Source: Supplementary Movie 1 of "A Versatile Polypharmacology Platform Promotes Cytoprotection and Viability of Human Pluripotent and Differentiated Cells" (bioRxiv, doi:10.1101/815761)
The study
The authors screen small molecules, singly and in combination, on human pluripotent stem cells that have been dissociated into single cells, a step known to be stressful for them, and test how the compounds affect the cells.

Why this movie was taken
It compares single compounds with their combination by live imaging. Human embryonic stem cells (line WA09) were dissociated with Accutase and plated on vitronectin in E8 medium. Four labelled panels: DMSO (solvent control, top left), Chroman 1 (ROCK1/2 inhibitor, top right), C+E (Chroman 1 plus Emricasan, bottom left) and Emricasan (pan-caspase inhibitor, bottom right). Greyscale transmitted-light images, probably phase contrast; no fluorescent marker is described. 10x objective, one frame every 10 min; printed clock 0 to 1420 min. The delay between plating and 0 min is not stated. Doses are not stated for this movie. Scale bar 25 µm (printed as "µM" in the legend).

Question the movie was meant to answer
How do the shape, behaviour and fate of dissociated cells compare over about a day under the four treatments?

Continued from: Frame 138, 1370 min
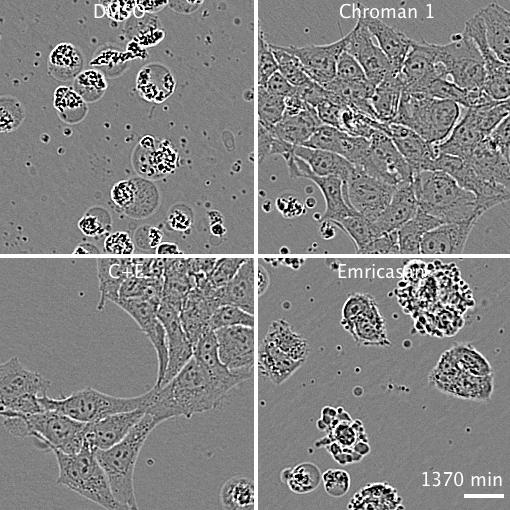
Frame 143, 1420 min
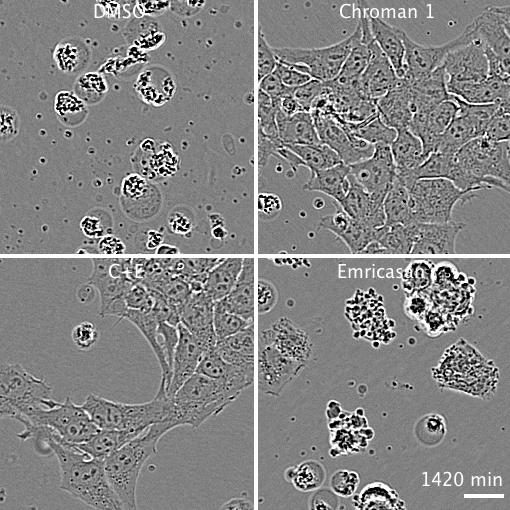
Over this final interval, Emricasan cells show that a calm phase can still collapse abruptly, so only part of my 1370 min spreading claim holds. The upper middle pair stays smooth until 1380 min, then bursts into blebs by 1390 min and remains covered. The right-hand cluster erupts at the same time but lies flat again by 1420 min. The leftmost cells stay spread for the whole interval, making them the best case for escape, probably because adhesions have outlasted contractile surges. Smooth, rounded bodies emerge at the edge of the large upper cluster, perhaps relaxing or mitotic cells. A ballooned remnant drifts in and settles, so it does not show a local death; the resident body beside the lower cluster, ballooned for most of the day, probably does.

Chroman 1 and C+E cells remain linked sheets, with no cyclic blebbing; Chroman 1 cells largely close the crescent-shaped gap beside one broad cell. A loose, granular body enters the C+E bay. DMSO remnants stay dead. ROCK inhibition thus restores spreading and cohesion, while caspase inhibition keeps most but not all cells whole; any added survival from combining them cannot be judged from these small fields.

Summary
Accutase separates epithelial stem cells, probably driving Rho–ROCK–myosin contraction that opposes integrin-based spreading; death by caspases is a separable step. The treatments had already diverged at 0 min: Chroman 1 and most C+E cells lay flat, while DMSO and Emricasan cells were round or blebbing. Blebbing proved reversible, and cells divided under every treatment in the first 200 min (DMSO probably). Daughters with ROCK inhibited began to flatten within about 10–20 min, whereas Emricasan daughters soon blebbed again.

From about 300 min at the panel's edge, and 400 min among the central cells, DMSO cells broke into beaded fragments, probably by apoptosis. By 830 min the visible DMSO cells were granular remnants beside pale balloons, fitting secondary necrosis. Most Emricasan cells kept contracting and relaxing to 1420 min, with spells of spreading from 30 min onward; a few stayed spread from about 1240 min. One small Emricasan cell became an inert, ballooned remnant by about 250 min. The Chroman 1 groups met by about 250 min and, dividing within the sheet, packed tightly while gaps opened and closed. C+E cells also formed linked, dividing sheets; some of their bays opened when a cell at the margin divided. Linked sheets suggest cohesion, but junction proteins were not visualised.

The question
The movie answers partly. It is clear on shape and behaviour: at 0, 140 and 320 min, ROCK-inhibited cells spread and join, while DMSO and most Emricasan cells bleb. Fate separates later: 440, 650 and 830 min show DMSO cells breaking up, while most Emricasan cells remain whole and active but poorly spread. At 1420 min, linked Chroman 1 and C+E sheets contrast with DMSO remnants and mixed blebbing, flat and ballooned Emricasan bodies. Whether C+E improves survival over Chroman 1 is unanswered: each treatment has one small field, cells enter and leave it, and no death marker or count is available.

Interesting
1. Emricasan cells bleb and calm repeatedly for nearly a day, and touching cells can be in opposite states (130 min). In other work on the same line, early "dynamic" blebbing showed no active caspase-3/7, and most cells attached within about an hour, once it stopped [PMC6414319]; here it recurs for a day. Contraction may behave as a cell-by-cell excitable switch. The cycling is certain, the mechanism a guess. Test with a RhoA activity sensor and myosin imaging, adding Chroman 1 mid-cycle.

2. Blebbing cells round up, divide and bleb again within 10–20 min (100–120 min). Mitosis may temporarily reorganise the cortex, without resetting whatever sustains contraction. Confident about the divisions, less so about the cause. Test with histone and phospho-myosin imaging, and by inhibiting ROCK at mitotic exit.

3. Dying DMSO cells extend branched, beaded arms (300, 400–440 and 550–560 min), then swell. The arms resemble the beaded apoptopodia of dying monocytes, which were not found in the epithelial lines tested there [PMC4490561], so the likeness may be only in shape. No Emricasan cell shattered this way, which suggests caspase dependence, yet one there still ended ballooned, so another death route, or damage before the drug acted, is possible. Moderately sure. Test with annexin V, a caspase-3 reporter and a membrane-impermeant dye, adding Emricasan at different times.

